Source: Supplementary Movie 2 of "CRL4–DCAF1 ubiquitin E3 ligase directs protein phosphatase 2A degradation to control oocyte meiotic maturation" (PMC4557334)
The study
The authors delete DDB1, a linker component of the CRL4 ubiquitin ligase, specifically in mouse oocytes (Ddb1 fl/fl;Gdf9-Cre), and test what CRL4 does in meiotic maturation.

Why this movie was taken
To follow securin in live DDB1-deleted oocytes; a companion movie shows wild type. Fully grown oocytes were held at the germinal vesicle stage with milrinone, injected with mRNAs for mCherry-securin (red, reports securin level) and GFP-tubulin (green, microtubules), and released after 2 h. Left panel: transmitted light with colour overlay, one whole oocyte and parts of neighbours. Right panel: red channel alone (labelled W=594), same field. The blue-violet overlay colour is not explained in the caption; the methods also mention RFP-H2B (chromatin), but whether it is this signal is unsure. Images every 5 min; printed clock runs from 0 to about 15 h 40 min. Printed scale bar 5 µm, which looks too small for a mouse oocyte.

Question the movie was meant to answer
How does the mCherry-securin signal behave over time in an oocyte without DDB1?

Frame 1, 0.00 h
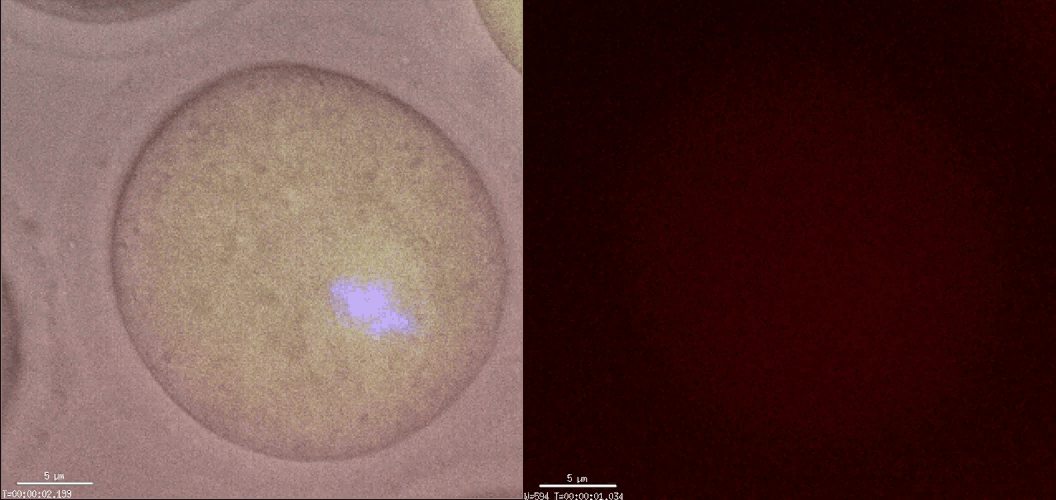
The cell is a fully grown mouse oocyte, whose DDB1 gene was deleted by Gdf9-Cre during follicle growth, leaving its CRL4 ubiquitin ligases without their linker. Normally, high cAMP holds the oocyte in prophase I. Once the milrinone block is lifted, CDK1 rises, the germinal vesicle breaks down, and microtubules build a spindle around the paired homologues. Securin restrains separase until the bivalents are attached. APC/C-Cdc20 then marks securin and cyclin B for destruction, and separase cuts cohesin along the chromosome arms, so homologues part and a polar body is extruded. The movie asks whether an oocyte lacking DDB1 still makes that switch, with mCherry-securin reporting the balance between translation of the injected mRNA and destruction.

The oocyte is a single round cell with no polar body, so it has not completed meiosis I. It has probably already broken down its germinal vesicle: no nuclear outline or nucleolus is visible, and the unexplained overlay signal, probably condensed chromatin, forms one irregular off-centre clump. GFP-tubulin looks slightly enriched around that clump, consistent with early microtubule assembly. mCherry-securin looks dim as displayed but already stands clearly above the medium, diffuse through the cytoplasm, so translated reporter is present; this is the baseline for later changes.

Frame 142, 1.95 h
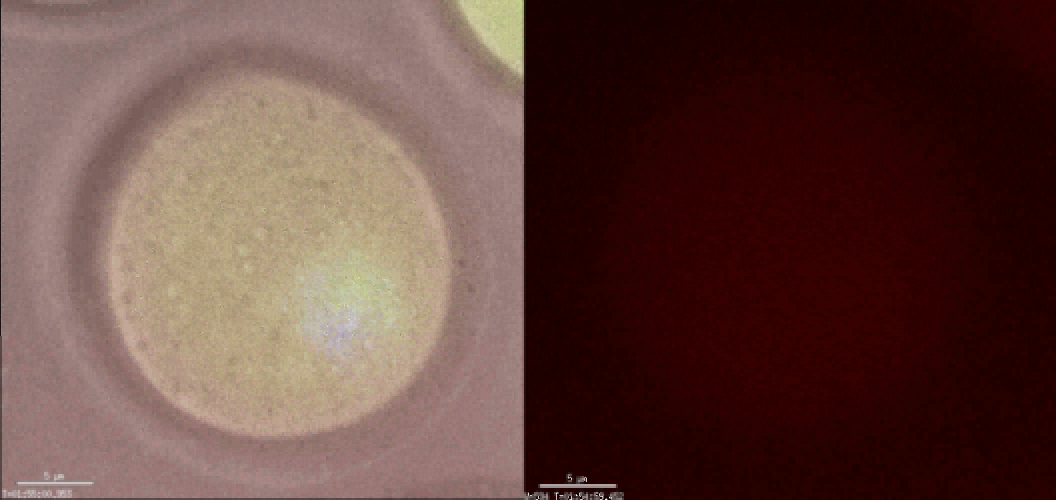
The oocyte is most likely assembling its first meiotic spindle. GFP-tubulin, only slightly enriched at the start, is now concentrated in a broad patch beside and over the presumed chromatin, while the rest of the cytoplasm shows no comparable focus. Mouse oocytes lack centrioles; in other studies, Ran-GTP around the chromosomes and scattered microtubule-organizing centres build a microtubule ball that later becomes bipolar. Something similar is probably happening here, though continued translation of the GFP-tubulin mRNA may add to the brightening, and no poles can be resolved.

The presumed chromatin turns from a compact clump into a faint haze from about 1 h, but the cell edge blurs at the same time, so loss of focus explains this better than chromosomes scattering or separating.

mCherry-securin stays diffuse and rises by only about 10% above its surroundings. Translation therefore probably runs slightly ahead of destruction, although the change in focus over the same two hours could produce part of this rise. With no polar body, the oocyte still appears to be before anaphase I.

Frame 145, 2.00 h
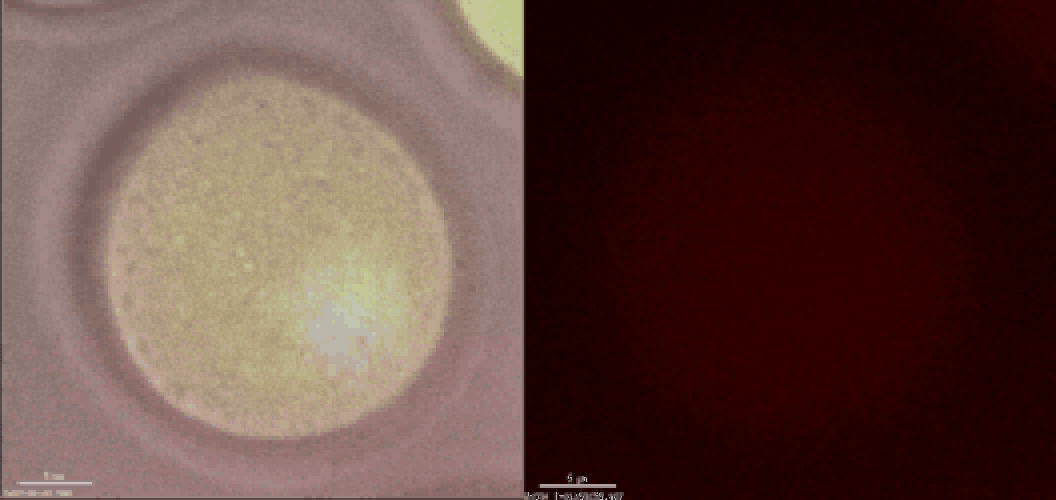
The oocyte has not visibly moved on in these five minutes, and is probably still assembling its first meiotic spindle. The GFP-tubulin patch stays in the same off-centre place, overlapping the presumed chromatin, with no resolvable poles or elongation. The chromatin signal looks paler and more merged with the tubulin, but this coincides with coarser image compression, so it is not evidence of chromosome movement.

mCherry-securin remains faint and diffuse, and no polar body has formed. That is unsurprising over one interval: in other studies, mouse oocytes spend several hours in prometaphase I, and APC/C-driven securin loss before anaphase unfolds over tens of minutes or longer. A steady signal this early therefore cannot tell us whether loss of DDB1 impairs securin destruction; that needs the later trend.

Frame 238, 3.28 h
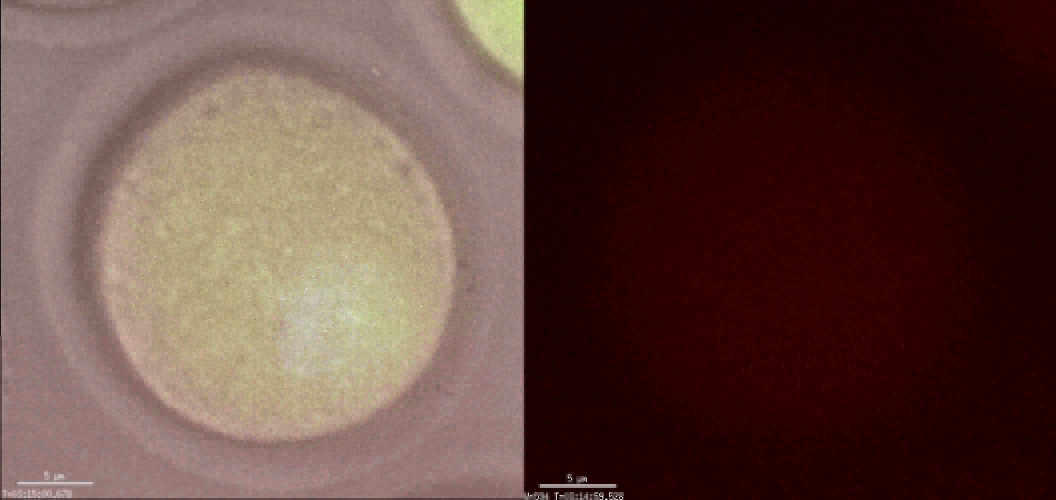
The oocyte is probably still in prometaphase I, with the microtubule mass and presumed chromosomes shifting relative to each other rather than separating. The chromatin signal drifts gradually, by less than a tenth of the cell's diameter, away from the nearest cortex toward the cell centre. GFP-tubulin now lies mainly on its cortical side, so the pair looks turned as well as displaced. In other studies, mouse bivalents are rearranged around the microtubule ball before they align, and cytoplasmic actin moves the spindle; either could contribute here. Both signals also grow broader and softer, so tilting of the assembly or drift out of focus could explain part of the change. No bipolar axis or metaphase plate can be resolved.

mCherry-securin remains diffuse and gains only about 5% over its surroundings, continuing its slow accumulation, and no polar body has formed. Translation of the reporter still slightly outpaces its destruction and there is no anaphase-like drop, so the effect of DDB1 loss on securin remains open.

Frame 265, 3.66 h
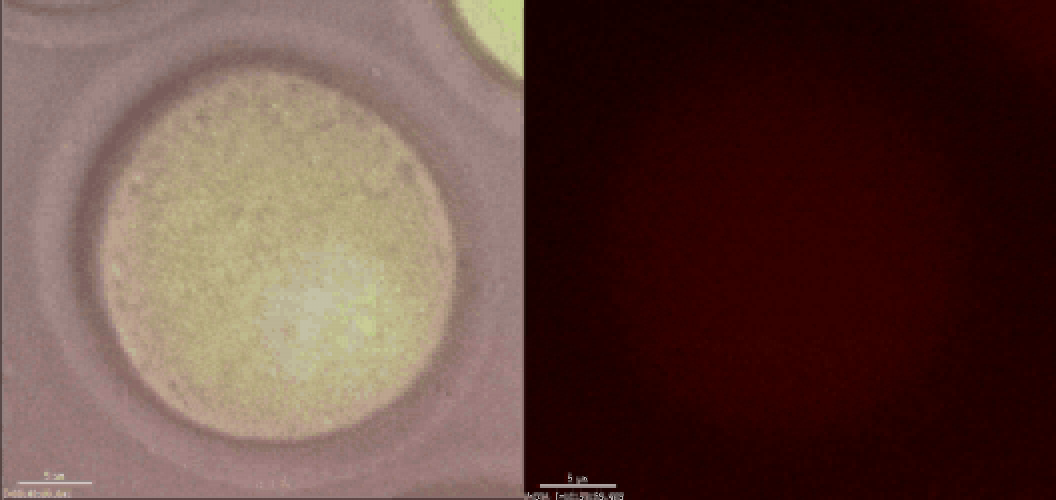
The oocyte is probably still in prometaphase I, slowly rearranging chromosomes and microtubules. The inner edge of the presumed chromatin creeps a few percent of the cell's diameter further toward the centre, while the GFP-tubulin on its cortical side stays almost in place. The chromosomes therefore seem to be spreading or shifting relative to the microtubules, rather than the whole assembly moving together, although tilting or a change in focus could look the same.

Within the tubulin mass, a small brighter focus stays in nearly the same spot for most of the interval. It could be clustered microtubule-organizing centres or a forming pole, but with no second focus visible opposite it, a bipolar spindle cannot be claimed. The softer look at the end comes with coarser compression, so it does not show microtubules disassembling.

mCherry-securin remains faint and diffuse, with no change beyond flicker, and no polar body has formed. The oocyte gives no sign yet of a net loss of securin or of anaphase.

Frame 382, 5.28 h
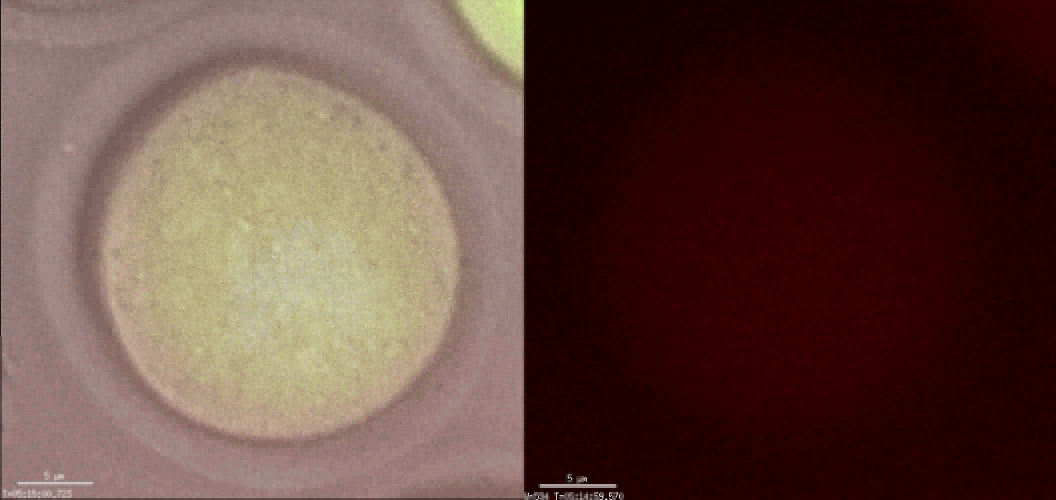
The oocyte is probably still in prometaphase I, with its chromosomes and microtubules drifting away from the nearest cortex toward the cell centre. The presumed chromatin moves gradually by about a tenth of the cell's diameter, most visibly after about 4 h, and remains one broad haze rather than two separating masses. In other studies, mouse spindles travel to the cortex before polar body extrusion; this movement is inward, so it does not yet bring the chromosomes to a division site.

GFP-tubulin loses its distinct cortical-side patch and spreads diffusely around the chromatin. The small focus fades by about 4.2–4.5 h, which weakens its reading as a stable pole. The microtubules may be reorganizing, but the assembly rising or sinking out of the focal plane could equally blur both signals, so spindle disassembly cannot be inferred.

mCherry-securin keeps accumulating slowly, reaching roughly a quarter more contrast with its surroundings than at the start, and no polar body forms. Translation is still ahead of destruction, so the oocyte gives no evidence yet of the securin loss expected before anaphase.

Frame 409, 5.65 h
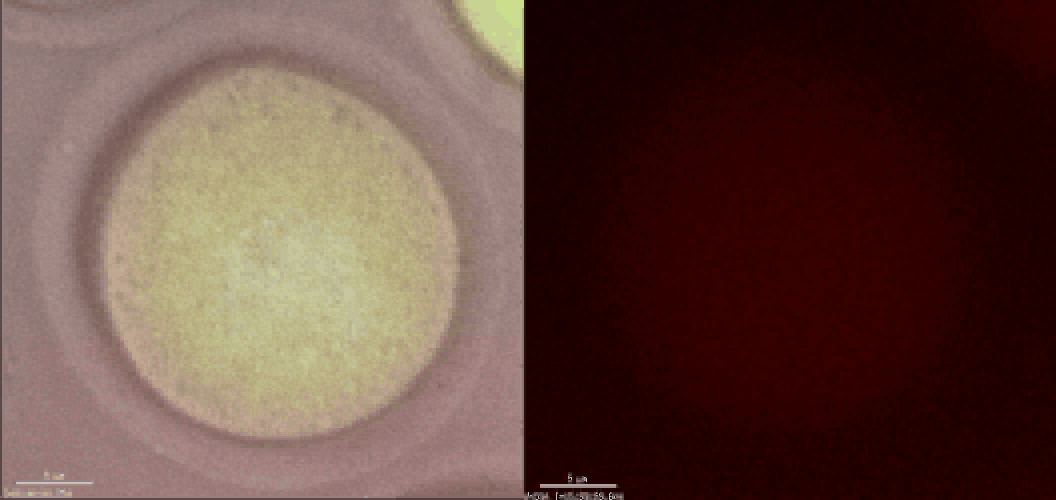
The oocyte has not visibly changed its meiotic stage over these 20–25 minutes and is probably still in prometaphase I. The presumed chromatin remains a single broad haze near the cell centre, and its earlier inward drift has slowed or paused, with any remaining shift too small to separate from flicker. GFP-tubulin stays diffuse around it, with no resolvable poles or spindle axis. The final softening and loss of grain affect the whole cell and come with coarser compression, so they do not show chromosomes dispersing or microtubules disassembling.

mCherry-securin remains faint and evenly spread, without a sustained rise or fall, and the cortex stays smooth, with no polar body. In other studies, wild-type mouse oocytes often have a bipolar spindle by this time but have not yet entered anaphase. The lack of securin loss is therefore not yet a delay that can be attributed to missing DDB1, and so dim a reporter could hide a small change.

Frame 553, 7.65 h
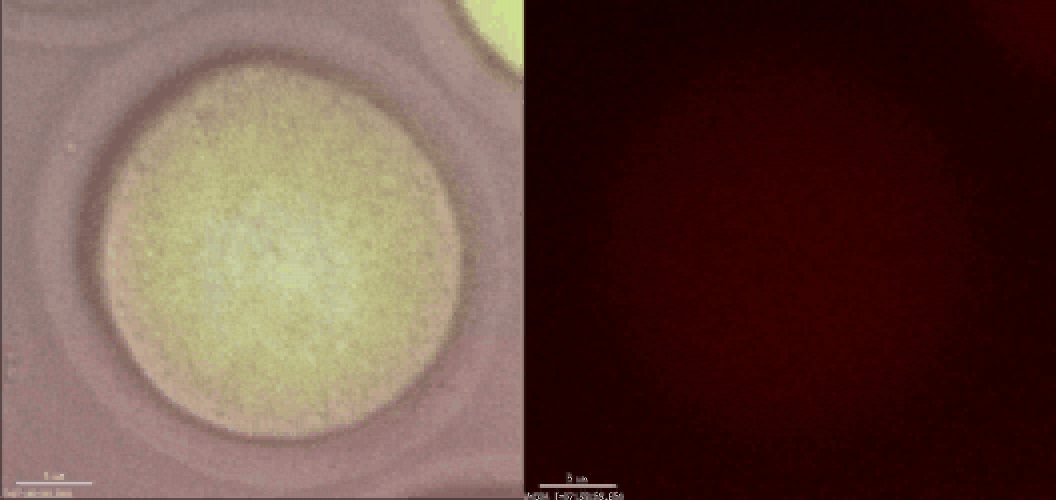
The oocyte is probably still in meiosis I before anaphase, with chromosomes and microtubules kept together at the cell centre. The presumed chromatin remains a single broad haze and drifts about 7% of the cell's diameter in the same inward direction, mostly after about 7 h, taking GFP-tubulin with it; the two move as one assembly. By the end GFP-tubulin looks slightly stronger within the haze, perhaps a spindle coming nearer to focus or gaining microtubules, but no axis or plate can be resolved. A tiny bright spot holds its place at the haze's edge from about 6.3 to 7.3 h, then fades; it could be a microtubule-organizing centre or merely a cytoplasmic granule.

mCherry-securin has stopped accumulating and holds a plateau, with translation and destruction about balanced, and no polar body forms. In other studies, wild-type mouse oocytes often enter anaphase I about 7–10 h after release, and the wild-type companion of this movie is also still undivided at this time on its clock. The absence of division is therefore not yet a delay.

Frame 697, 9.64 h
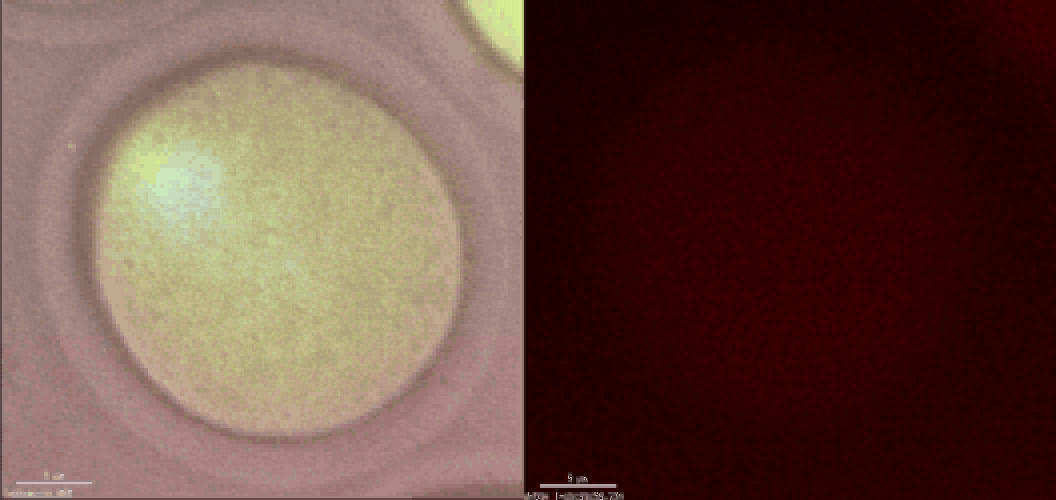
The oocyte has most likely moved its chromosomes and spindle to the cortex, the step that prepares an asymmetric division, and has begun to lose securin. The presumed chromatin, a broad central haze until about 8 h, shifts and stretches slowly up to about 9 h, then faster, toward the cortex opposite the side where it began. By 9.64 h it is a brighter, more compact mass about a third of a cell diameter from its earlier position. GFP-tubulin is concentrated on the cortical side, between the chromatin and the membrane, and the cell edge there bulges slightly. In other mouse oocytes, actin drives this migration late in meiosis I; rolling of the cell could add to the apparent path. The sharpening suggests that the assembly also rose into focus, so the earlier haze was probably defocus rather than dispersal.

A faint paler area remains toward the centre, but it is too weak to be called a second chromosome set, so anaphase cannot be claimed, and no polar body has formed. mCherry-securin, level until about 8.3 h, falls steadily and has lost about a fifth of its contrast with the surroundings just before 9.64 h. The neighbouring oocyte's signal does not fall, nor does this cell's cytoplasmic GFP-tubulin, so bleaching explains it poorly. Destruction has probably overtaken translation, as APC/C activation would cause. In wild-type oocytes securin loss starts over two hours before separase acts (PMC8280194).

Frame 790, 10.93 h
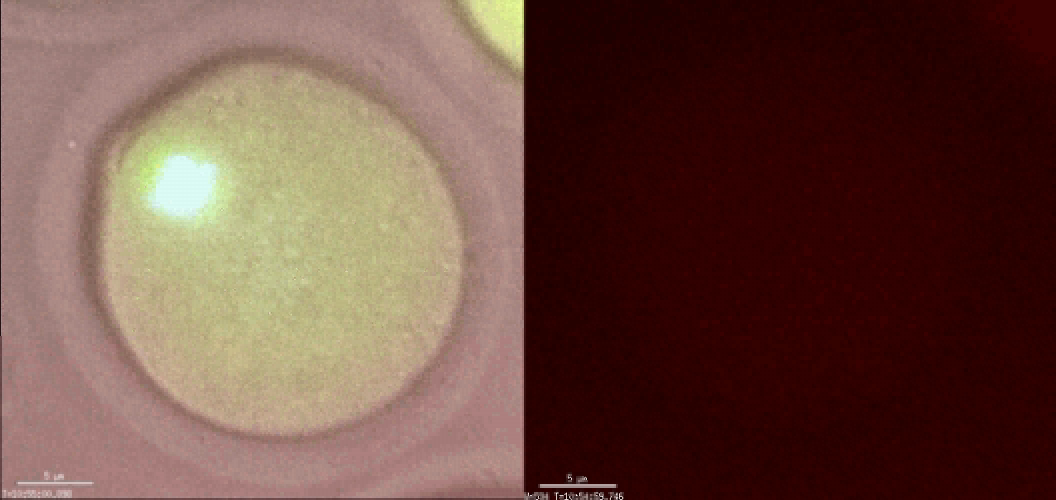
The oocyte destroys much of its remaining mCherry-securin while its chromosomes wait beneath the cortex, so it appears to have switched on APC/C as an oocyte nearing anaphase I would. The reporter's contrast with its surroundings falls to a little under half of its earlier plateau by about 10.7 h, then levels off. The neighbour stays bright, and GFP-tubulin in this cell's cytoplasm does not drop with it, so neither bleaching nor a change of display accounts for the loss. A slower translation rate could contribute, but the reporter must also be degraded for the signal to fall.

The presumed chromatin brightens and sharpens quickly up to about 10.1 h, then stays in place as one compact mass. Entry into the focal plane probably explains most of this brightening. GFP-tubulin forms a halo around it, strongest on the cortical side, consistent with a tilted spindle; the signal is too saturated to show a plate, or homologue masses stacked along the line of sight.

From about 10.1 h, as securin nears its minimum, the nearby membrane flattens into an angular shoulder, and a thin line appears beneath it by 10.93 h. In other mouse oocytes, Ran-GTP from chromatin organizes actin and myosin in the overlying cortex, and falling CDK1 makes the cortex protrude (PMC6168559); either may be at work here. No polar body has separated.

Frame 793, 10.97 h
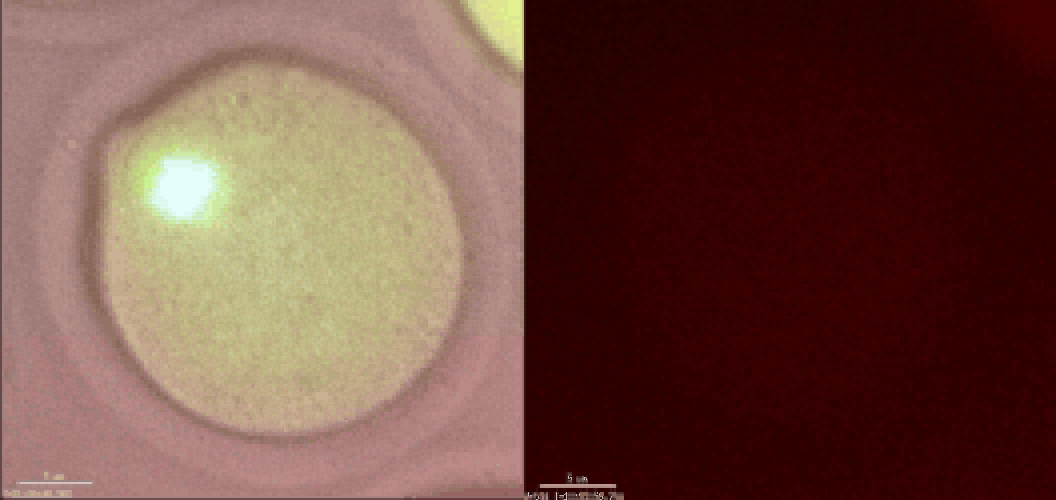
The oocyte is probably still remodelling the cortex over its chromosomes, at a time when its securin has already fallen and anaphase I would be expected. Over these few minutes, the membrane shoulder nearest the chromatin becomes more angular, with a slight kink where it meets the flattened stretch. This could be an early cortical protrusion or the start of furrowing, driven by actin and myosin, but one coarsely compressed frame cannot show an ingressing furrow. The thin line noted beneath the membrane at 10.93 h is not visible now, so it should not be treated as a stable cortical structure.

The presumed chromatin stays in place as one saturated mass, still haloed by GFP-tubulin, without separating into two. Its slightly rounder outline is within image variation. mCherry-securin holds the low level it reached at about 10.7 h, with no rebound, and no polar body has separated. Lowered securin should release separase unless cyclin B-CDK1 still holds it, since either inhibitor is sufficient in mouse oocytes (PMC12017502).

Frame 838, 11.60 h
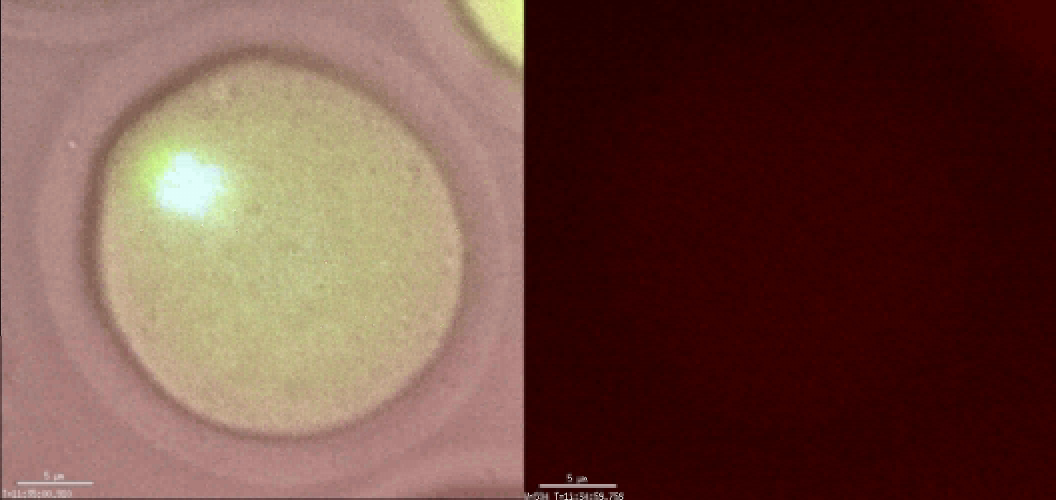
The oocyte is still undivided, and its cortex relaxes rather than pinching off a polar body. The angular kink over the chromosomes flattens and rises again slightly, and the shoulder is a smoother curve by 11.60 h, so my earlier suggestion of early furrowing at 10.97 h now looks unlikely. Fluctuating actomyosin tension in the cortex overlying the chromatin is probably a better explanation.

Beneath it, the presumed chromatin stays one saturated mass, becoming slightly smaller and more lobed while its centre edges inward by a very small distance. GFP-tubulin shows more clearly as a cap on the cortical side, consistent with a spindle end pointing toward the membrane. Tilting or a small focus change could produce the same view, and no second chromosome mass appears, so anaphase cannot be claimed.

mCherry-securin stays at its low level, about an hour after its fall ended, yet no homologue separation has followed. In wild-type oocytes separase becomes active only in the last 20–30 minutes before the polar body appears (PMC8280194), so the interval is beginning to look too long. The securin switch seems to have been thrown without its usual consequence, although some reporter may remain.

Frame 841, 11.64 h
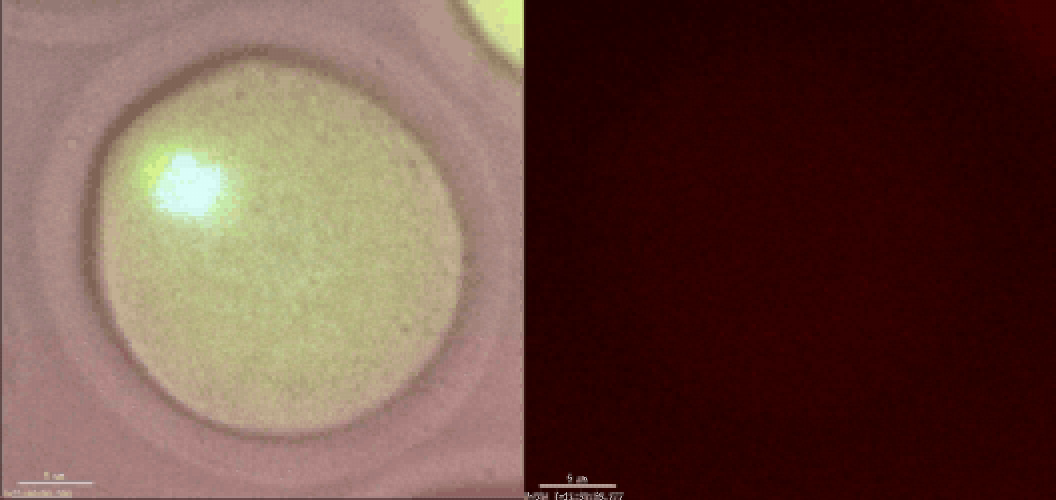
The oocyte has not visibly advanced over this single interval and remains undivided, holding its chromosomes beneath the cortex. The presumed chromatin keeps its position and lobed outline as one saturated mass, and GFP-tubulin still caps its cortical side, so the assembly appears to be parked rather than moving. In other mouse oocytes, homologues part by several micrometres within about 10-15 minutes of anaphase onset. The lack of any elongation therefore argues against rapid separation in the image plane, though separation along the line of sight would be hidden.

The cortex over the chromosomes stays flattened, and its shoulder may be marginally straighter, within the fluctuation already seen. No furrow or polar body forms, so sustained local cortical tension remains only a guess.

mCherry-securin looks smoother and slightly darker, but cell and background darken together, so this is not further destruction. It remains at the low level reached about an hour earlier, and still no separation follows.

